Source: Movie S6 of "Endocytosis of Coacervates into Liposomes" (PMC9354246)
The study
The authors mix complex coacervates (liquid droplets formed by phase separation) with liposomes, as a cell-free model of how condensates and membranes interact. They vary the charge of the membrane and the composition of the droplets to tune the attraction between them.

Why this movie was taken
It is one of several time-lapses of the same composition with different droplet and liposome sizes; this one is from the same sample as Movie S5 at another position. Spermine/polyU (13/1) coacervates are red (Alexa-647); POPC/DOTAP (20 wt% DOTAP, positively charged) liposomes, which also contain cholesterol, are green (ATTO-488, membrane label). No living cells are present. Single panel, confocal fluorescence, two channels overlaid. The printed clock (min:s) runs from 00:00 to 22:05, about 5 s per frame (worked out from 266 frames); playback is 50 times real speed. Scale bar 10 µm.

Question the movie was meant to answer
How do the droplets and the liposome membrane behave over time when they are in contact, and does this depend on their sizes?

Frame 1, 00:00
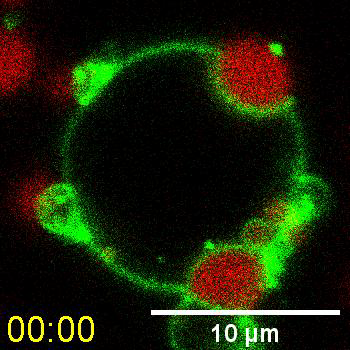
This is a cell-free model of how condensates adhere to and remodel membranes. The droplets are liquid coacervates of spermine, a polycation, and polyU RNA, a polyanion; the liposome is a closed bilayer carrying positive DOTAP. The polyanionic RNA probably drives adhesion by binding DOTAP. Wetting gains energy as contact area grows, but wrapping a droplet costs bending energy and needs spare membrane area, and stretching raises tension. The balance decides whether a droplet merely sticks, is partly wrapped, or is engulfed, and droplet and liposome size should shift it.

Adhesion is already well advanced when recording starts. The main liposome, roughly 12–13 µm across, has an apparently empty lumen with no polyU-rich phase filling it. One droplet of about 4 µm pushes its membrane inward into a cup, with bilayer lining the lumen-facing side while the outer face looks largely bare: partial wrapping. A similar droplet sits where this liposome meets a neighbour, with membrane around much of its edge, so it may bridge the two. Beside it, smaller droplets bulge toward the lumen with faint lipid rims, perhaps more fully wrapped, though one optical section cannot prove closure. Intense lipid patches near droplets are probably folded membrane or adhering smaller liposomes, a possible area reserve.

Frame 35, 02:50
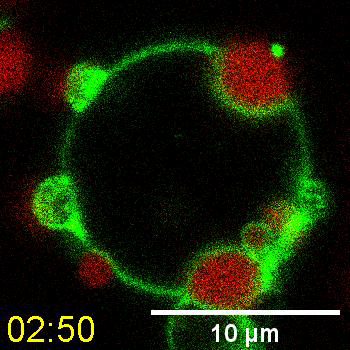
The liposome contains small droplets already wrapped in bilayer, so the earlier note's "empty lumen" holds only for a bulk polyU phase. Several bodies about 1–2 µm across, with polyU-rich cores and ATTO-488 lipid rims, enter and leave the optical section inside the lumen: one sits near the lower membrane from about 00:20, smaller ones pass at 00:50–00:55, and a clearly rimmed one hangs free at 01:35. Their movement over micrometres between views fits Brownian motion of detached particles. They were probably engulfed earlier, the liposome's own membrane closing around them, but neither closure nor scission is seen here.

A droplet of about 2 µm straddles the lower-left membrane in focus at 00:40–00:45, with bilayer capping its lumen-facing side and the outer face bare. It is faint and outside the wall at 00:55, fades, and is back at 02:50 touching the outer membrane with the same one-sided cap. If it is the same droplet, it is adhered and partly wrapped but moving in its seat, rather than newly arriving.

The two 4 µm droplets barely change. Their wrapping may be limited by spare membrane area and tension, since a larger droplet needs far more bilayer to cover it.

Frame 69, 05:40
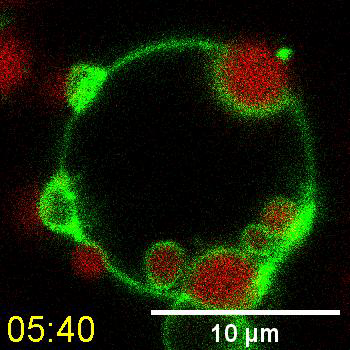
The liposome holds a droplet of about 2 µm that appears fully wrapped: at 04:15 its polyU-rich core has a complete ATTO-488 rim, with lumen between it and the liposome wall. It leaves the section, and probably the same body lies by the lower membrane at 05:40. This strengthens the case for earlier engulfment, though a thin neck out of plane cannot be excluded.

It did not come from the outer droplet, since both are visible at 04:15. That droplet, similar in size, seems more deeply embedded at 03:20 and 04:15 but is mostly bare outside again at 05:40, disappearing between views. It is probably rocking or moving through the section, so steady wrapping is not shown. Size alone may therefore not set the outcome; local spare membrane or a wrapping barrier may matter.

The larger droplets remain partly wrapped. The adjacent small droplets stay separate from the lower one, probably because intervening bilayer blocks coalescence.

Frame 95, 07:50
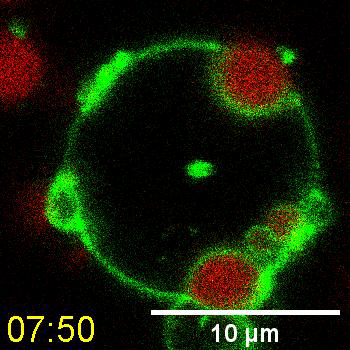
The liposome lumen also carries a lipid-dense particle, about 1 µm across, with no detectable polyU core. It enters the section by 07:05 and moves about 2 µm between 07:30 and 07:50, as expected for free diffusion in a fluid lumen. Its ATTO-488 signal far exceeds that of a wrapped droplet's rim, so it is probably a multilamellar vesicle or lipid aggregate. Nothing is seen budding from the wall, so it may have been trapped when the liposome formed.

The wrapped droplet by the lower membrane has left the section by 06:00, which supports its being mobile. The outer droplet disappears, returns mostly bare at 07:05 and fades again, so it has still not been engulfed.

The lipid patch on the upper left lies flatter along the membrane at 07:50, while its neighbouring droplet dims. It may be spreading, or turning in the section. The 4 µm droplets stay partly wrapped, consistent with a stable or trapped state.

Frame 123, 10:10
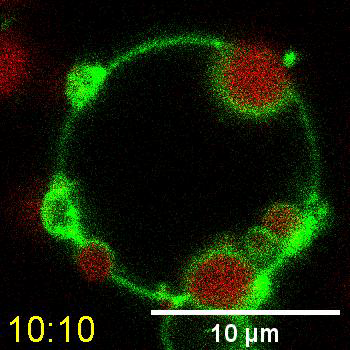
The outer 2 µm droplet stays adhered at the wall but keeps swinging in its seat. It is back by 08:00 and remains in or near the section to 10:10. In most views it sits across the membrane line with a thin bilayer cap toward the lumen and a largely bare outer face, but at 08:20–08:30, 08:55 and 09:30 its core blurs on the lumen side with lipid behind it, and each time it returns. The depth of wrapping does not increase lastingly over these two minutes. Adhesion is probably balanced by membrane tension and bending, although pinning by the neighbouring lipid-rich body could also help hold it.

The lipid patch on the upper left alternates between flat (08:30–09:00) and compact (08:15, 09:25, 10:10), so the spreading suggested earlier is unlikely; the body is more probably rocking or drifting through the section.

In the lumen, a lipid-dense particle, probably the same one, lies about 4 µm away by 08:15, while a separate small lipid-rimmed body lies across the lumen from it. Both are gone by 08:20, as expected for free diffusion. The 4 µm droplets remain partly wrapped.

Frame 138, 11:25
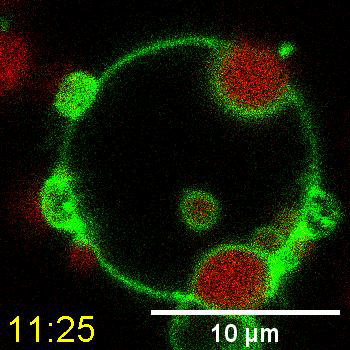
The liposome still carries a fully wrapped droplet as free cargo. At 11:05 a body of about 2 µm, with a polyU core and an ATTO-488 rim, rests against the lower large droplet next to the small wall-side ones and does not fuse with any of them. By 11:25 it lies well inside the lumen with a continuous rim, clear of every wall. It probably drifted in from just out of section, since a faint polyU haze sits above the lower large droplet at 10:55–11:00. It is unlikely to be a newly engulfed droplet, because the outer 2 µm droplet and the two small wall-side droplets are all still visible. Small lipid specks also pass through the lumen, one broken into streaks at 11:00, probably by fast motion during scanning.

The outer droplet stays partly wrapped until 11:20, then looks dim and outside the membrane at 11:25. In the same step the lower large droplet looks wider (about 4.0 to 4.4 µm) with a sharper rim, and the small droplets fade. This joint change suggests that this side of the liposome tilted or shifted through the section, rather than droplet growth or unwrapping. The upper 4 µm droplet remains partly wrapped.

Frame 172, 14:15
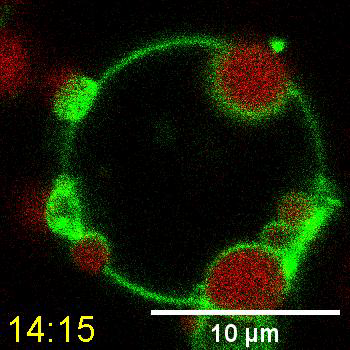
The outer 2 µm droplet switches between a deeply seated and a shallow position, with no net progress toward engulfment. It sits across the membrane line with a bilayer cap toward the lumen at 11:55, 12:20, 13:20 and 14:15, but looks dimmer and further outside at 12:50 and, less so, at 13:45. The two small wall-side droplets stay visible through these swings, so the droplet probably rocks locally in its membrane pocket; this weakens the earlier idea of one tilt shared with the lower large droplet.

Those small droplets regain clear polyU cores and lipid rims. They remain distinct from each other and from the large droplet despite close contact, supporting bilayer as the barrier to coalescence.

The mottled lipid body outside this contact shrinks to a streak. It may be leaving the section or flattening onto the wall. The free wrapped droplet has left view by 11:55, and small lipid particles keep passing through the lumen. Both 4 µm droplets stay partly wrapped.

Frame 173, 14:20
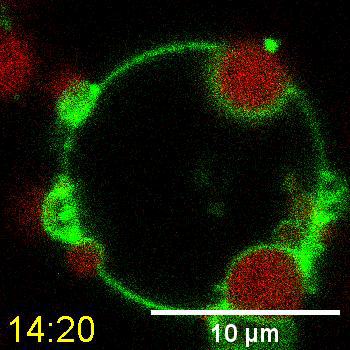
The liposome shifts as a body by about 0.3–0.5 µm toward its lower neighbour within 5 s, and the lower 4 µm droplet slides about 0.9 µm sideways along the contact, but its wrapping does not deepen. The droplets lying outside the liposome do not move, so this is real motion and not drift of the field. The ATTO-488 cap on the lower droplet's lumen-facing side travels with it, and so does the neighbouring liposome below, which supports the idea that the droplet bridges the two. The upper large droplet hardly moves while the wall around it shifts, so it is probably held by something other than this liposome, and the membrane adjusts around it as a fluid bilayer allows. Flow or a tug from the neighbour could have pulled the liposome.

The small wall-side droplets move the same way as the lower droplet by less, and their cores dim, but the lower one keeps a lipid boundary against it. The lipid streak beside them kinks and broadens into a mottled body, so the earlier permanent flattening or loss from view now looks unlikely; it is more probably a mobile, deformable membrane reserve or adhering vesicles turning through the section.

The outer 2 µm droplet shifts slightly outward, within its earlier rocking.

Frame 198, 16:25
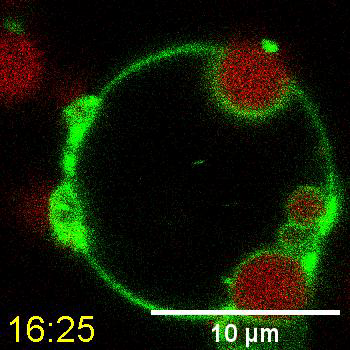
The liposome keeps its wrapped droplets as separate, mobile cargo while the lipid on its outer wall rearranges. At 15:15–15:20 a free droplet of about 2 µm shows a polyU core inside a continuous ATTO-488 rim, near a lipid-dense particle; it passes close to the left wall by 15:35–15:40 and moves off again. A similar body with a blurred core at 16:05 is probably the same droplet cut near its edge; by 16:25 only streaks remain in the lumen.

The outer 2 µm droplet is abruptly overlaid by lipid at 14:30, straddles the wall clearly again at 15:05–15:10, then fades and is gone by 16:25. Faint polyU at its site at 15:45 and 16:05, after the wrapped droplet appeared, argues against fresh engulfment; it has probably moved out of the section beneath or above the lipid body beside it.

The upper-left lipid patch lengthens along the wall, nearly reaching the next lipid body. This revives the spreading idea judged unlikely earlier, though attached vesicles turning into view could look similar. Opposite, the mottled lipid flattens again and the upper wall-side droplet comes into focus with a lipid rim, still unfused. Both 4 µm droplets stay partly wrapped.

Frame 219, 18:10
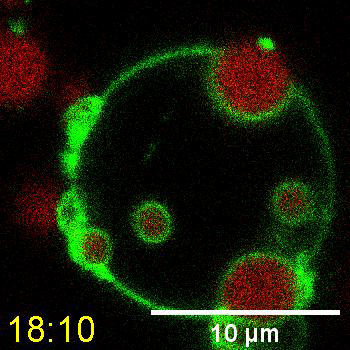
The droplet at the wall beside the lower-left lipid body, probably the outer 2 µm one tracked earlier, now looks nearly or fully wrapped in many views. Faint at 16:40, it is distinct by 16:50 and straddles the membrane with a bare outer face at 17:00. By 17:35, and again at 18:10, it sits on the lumen side with an ATTO-488 rim, while dense lipid backs its outer face. That lipid may supply the spare membrane needed to cover it. At 17:50 it is blurred and shallower, so tilting could mimic closure; release from the wall is not seen.

A separate wrapped droplet crosses the lumen at 17:45–17:55 and is sharp again at 18:10, so the wall droplet has not become free cargo.

On the opposite side, the upper wall-side droplet moves about 0.8 µm inward with its rim intact while the wall stays put and the dense lipid behind it fades. By 18:10 a strip of lumen under 1 µm wide separates the rim from the wall, so it is wrapped all round in this section. It drifts slowly and a lipid haze still links it to the contact beside the large droplet, so a tether is likely. The upper-left patch has not kept spreading: a thin gap separates it from the next body. Both 4 µm droplets remain partly wrapped.

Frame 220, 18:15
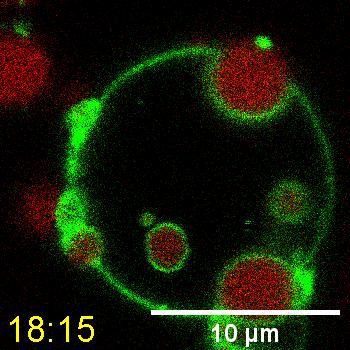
The droplet on the lower-left wall is not stably engulfed: within 5 s it moves about 0.5 µm outward and again sits across the membrane line, its outer face largely bare where dense lipid backed it at 18:10. The near-full wrapping suggested in the last note was therefore probably a tilted view of a partly wrapped droplet rocking in its pocket, although rapid partial unwrapping cannot be excluded.

The free droplet, by contrast, keeps a continuous ATTO-488 rim around a now sharper polyU core while moving about 1.6 µm. That step matches Brownian motion of a 2 µm particle in a watery lumen, so any tether to the wall must be long or absent. A particle under 1 µm, with lipid and perhaps some polyU, appears beside it; it probably drifted into the section, and budding is not shown.

The opposite wall-side droplet blurs, probably losing focus, and both 4 µm droplets stay partly wrapped.

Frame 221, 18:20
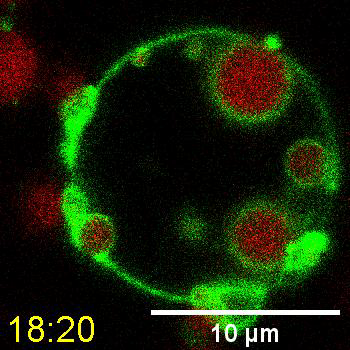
The two 4 µm droplets abruptly sit much deeper in the liposome, as the liposome itself moves. Within 5 s its free walls shift about 0.8 µm away from the lower neighbour, while the droplets lying outside stay put. The upper large droplet does not move and its core stays about 4.2 µm wide; instead the membrane advances past its formerly bare face, so bilayer now passes outside it. The lower one travels almost 3 µm, about 2 µm more than the liposome, and an ATTO-488 rim now surrounds most of its polyU core, with dense lipid at its outer side. Its core looks smaller and dimmer, so it has probably also moved through the focal plane, which may exaggerate closure. At its former seat the neighbour now appears as a compact, lipid-dense ring.

One reading is that adhesion drew the membrane over the nearly fixed upper droplet and pulled the lower one off the neighbour; release from the neighbour, or a drop in tension, may instead have come first. Nothing here reports tension. The liposome outline has not shrunk, and sealing and scission are not shown.

If the rims persist, the earlier stable partial-wrapping reading fails. The wall-side droplets also shift, the lower-left one inward again, and the free droplet loses focus, so part of this change is reorientation.

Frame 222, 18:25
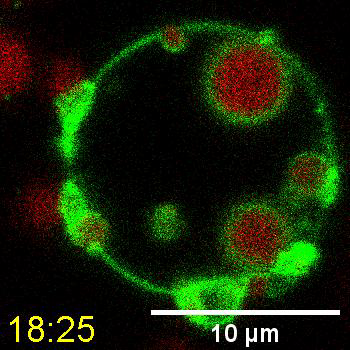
The two large droplets remain deeply wrapped, so their advance at 18:20 was more than a momentary tilt, and the earlier reading of stable partial wrapping now looks wrong. Both keep ATTO-488 around most of their polyU cores. A membrane line now also runs outside the lower one, separating it from a small polyU droplet newly visible beyond the wall. The lower rim is broad and dim, probably because the section cuts it off-centre, and dense lipid still touches it, so a neck may persist.

Adhering bodies along the lower right wall slide the same way by about 0.5–1 µm, including the wall-side droplet, its dense lipid and the neighbouring vesicle. The upper large droplet hardly moves, as a fluid bilayer would allow. The free droplet shifts about 1.3 µm and shows mostly lipid, probably cut near its pole. At the top wall, a small droplet carries a lumen-facing cap, while its outer face looks largely bare.

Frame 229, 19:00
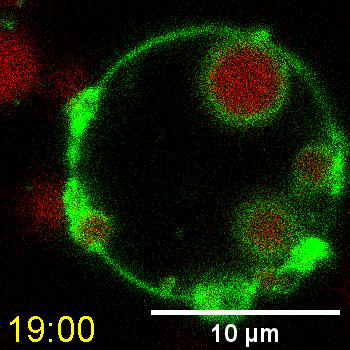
The liposome still holds both 4 µm droplets deeply wrapped, so their advance has lasted at least 40 s and a transient tilt is now a poorer explanation. ATTO-488 surrounds both polyU cores in every view; the lower core dims by 19:00, probably as it leaves focus. Between 18:55 and 19:00 the liposome shifts sideways by about 0.3 µm. The lower droplet goes with it and its dense lipid, by about 0.5 µm, whereas the upper droplet and its small lipid spot stay where they are. The two are therefore held differently: the lower one probably to this liposome's wall, the upper one perhaps also to something that does not move with it. Necks or adhesive attachments may remain, and scission is not shown.

The free droplet regains a continuous rim by 18:30, touches or nearly touches the lower large droplet at 18:35, then separates by 18:40 without fusing. Bilayer on each probably prevents coalescence, perhaps helped by DOTAP repulsion. It then drifts out of section.

The lower-left wall droplet fades and returns lumen-side, so it still rocks or shifts in depth. The small top-wall droplet disappears by 18:35; its fate is unclear.

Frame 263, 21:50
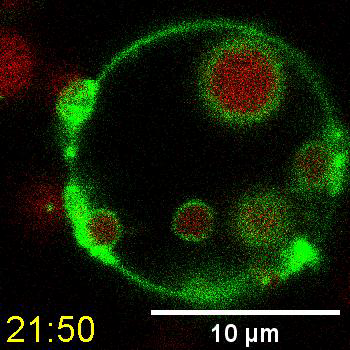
The liposome now holds its droplets in a lasting wrapped state: both 4 µm droplets keep lipid rims to 21:50, about 3.5 min after their advance. Neither is free. The upper one wanders only about 0.15 µm and the lower one less than 1 µm over these minutes, where a free 4 µm particle in water would diffuse several micrometres, so both remain held by necks, tethers or adhesion. The lower core keeps shrinking and dimming in section while the upper stays bright, as expected if it leaves focus. The upper one's marker spot of wall lipid fades, and the neighbour's lipid ring below blurs into a low haze.

The lower-left wall droplet now looks wrapped too. Lipid borders it whenever it is in focus to 20:25, it blurs into the dense patch around 20:35–21:25, probably through tilt or depth, then returns lumen-side with an ATTO-488 rim, backed by lipid extending farther along the wall. The mainly rocking, partly wrapped reading at 18:15 may therefore no longer apply, though a neck could hide in that lipid.

A free wrapped droplet, probably the earlier one, roams near the left wall from 19:30, touches the lower-left wall droplet at 20:20 without fusing, leaves the section, and a similar body is sharp at 21:50. A small droplet at the bottom wall, in view at 19:30–19:40, is gone by 19:55, fate unknown.

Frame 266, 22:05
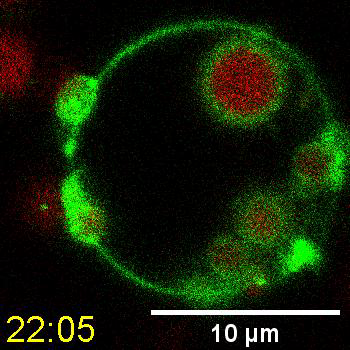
The liposome ends the recording holding its wrapped droplets as separate compartments, one of them free. That droplet moves about 2 µm by 21:55 and 1.3 µm by 22:00, as expected for Brownian motion, and comes to rest against or very near the lower large droplet. It barely moves laterally by 22:05, although both polyU cores stay distinct. Bilayer probably still blocks coalescence, while the slower motion may reflect drag near neighbours or weak adhesion; one short step cannot decide.

The lower-left wall droplet shifts about 0.5 µm outward as the dense lipid beyond it shortens along the wall. Its core is clear at 22:00, with a lumen-side rim and dense lipid behind, then blurs at 22:05. It probably remains wrapped but attached, tilting with that lipid.

Both large droplets keep their rims. Droplets of about 2 and 4 µm can therefore both reach deep wrapping, but final closure of the large ones remains unproven.

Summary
Spermine/polyU droplets adhere to the DOTAP liposome, probably because polyanionic RNA binds the cationic lipid. Adhesion energy drives wrapping, opposed by bending, tension and limited spare membrane. At 00:00 two droplets of about 4 µm were already partly wrapped, with bilayer facing the lumen and the upper one's outer face bare. They stayed so through 10:10 and 16:25. Small droplets with complete lipid rims diffused in the lumen, clearly so by 01:35, and had probably been engulfed before recording. A droplet of about 2 µm on the lower-left wall, already capped at 00:40, rocked in its pocket for many minutes, then looked mostly wrapped from about 19:00. Between 18:15 and 18:20 the liposome moved about 0.8 µm away from its lower neighbour and both large droplets became deeply wrapped: the membrane advanced over a stationary upper droplet, and the lower one moved almost 3 µm inward. The rims persisted to 22:05, but both droplets stayed nearly in place, unlike the free one, so they remain attached. Wrapped droplets touched without visible coalescence. The sequence resembles endocytosis without proteins.

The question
The movie answers the first part fairly clearly: droplets wet the membrane, rest partly wrapped, and can then become deeply wrapped and apparently engulfed while the liposome survives. Compare 00:00, 10:10 and 16:25 with 18:20 and 22:05. Neck closure and scission are not resolved in one optical section.

Size dependence is answered only partly. Droplets of about 2 and 4 µm both reach deep wrapping, so this range does not decide the outcome. Smaller ones were free cargo first, yet the lower-left droplet was slow too, so size alone does not set timing. In another recording of the same composition, a droplet of about 3.5 µm went from contact to a rimmed body inside the liposome in about 10 s, whereas the two here waited 18 min. In other vesicle–condensate systems, the vesicle's excess area and the relative sizes together decide between partial and complete engulfment (PMC11187966). One main liposome cannot test liposome size.

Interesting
1. Both large droplets advanced in the same 5 s interval in which the liposome shifted, after 18 min of little change. Adhesion may have drawn the membrane over the fixed upper droplet, or release from the neighbour or a loss of tension may have removed a common barrier. An earlier shift at 14:20, toward the neighbour, did not deepen wrapping. High confidence in the coincidence, low in the cause, since reorientation contributed. Test with fast volumetric imaging, a tension probe and a lumenal dye.

2. The liposome did not shrink as wrapping advanced. Its section widened beforehand, from about 12.7 µm at 00:00 to 13.7 µm by 14:15, stepped to about 14.0 µm at 14:20, and was 14.1–14.2 µm after the advance. Lipid-dense wall patches or neighbouring vesicles may have supplied membrane, but a slow shift in focal plane could explain the widening. Low confidence. Test by measuring area in 3D, differently labelling neighbours, and varying osmotic deflation.

3. Wrapped droplets stayed separate even in close contact (11:05, 18:35, 20:20, 22:00), so bilayer may preserve them as distinct compartments. Fairly confident about the absence of fusion, less about complete sealing. Test by photobleaching polyU in one droplet and adding RNase or fluorescent RNA outside.

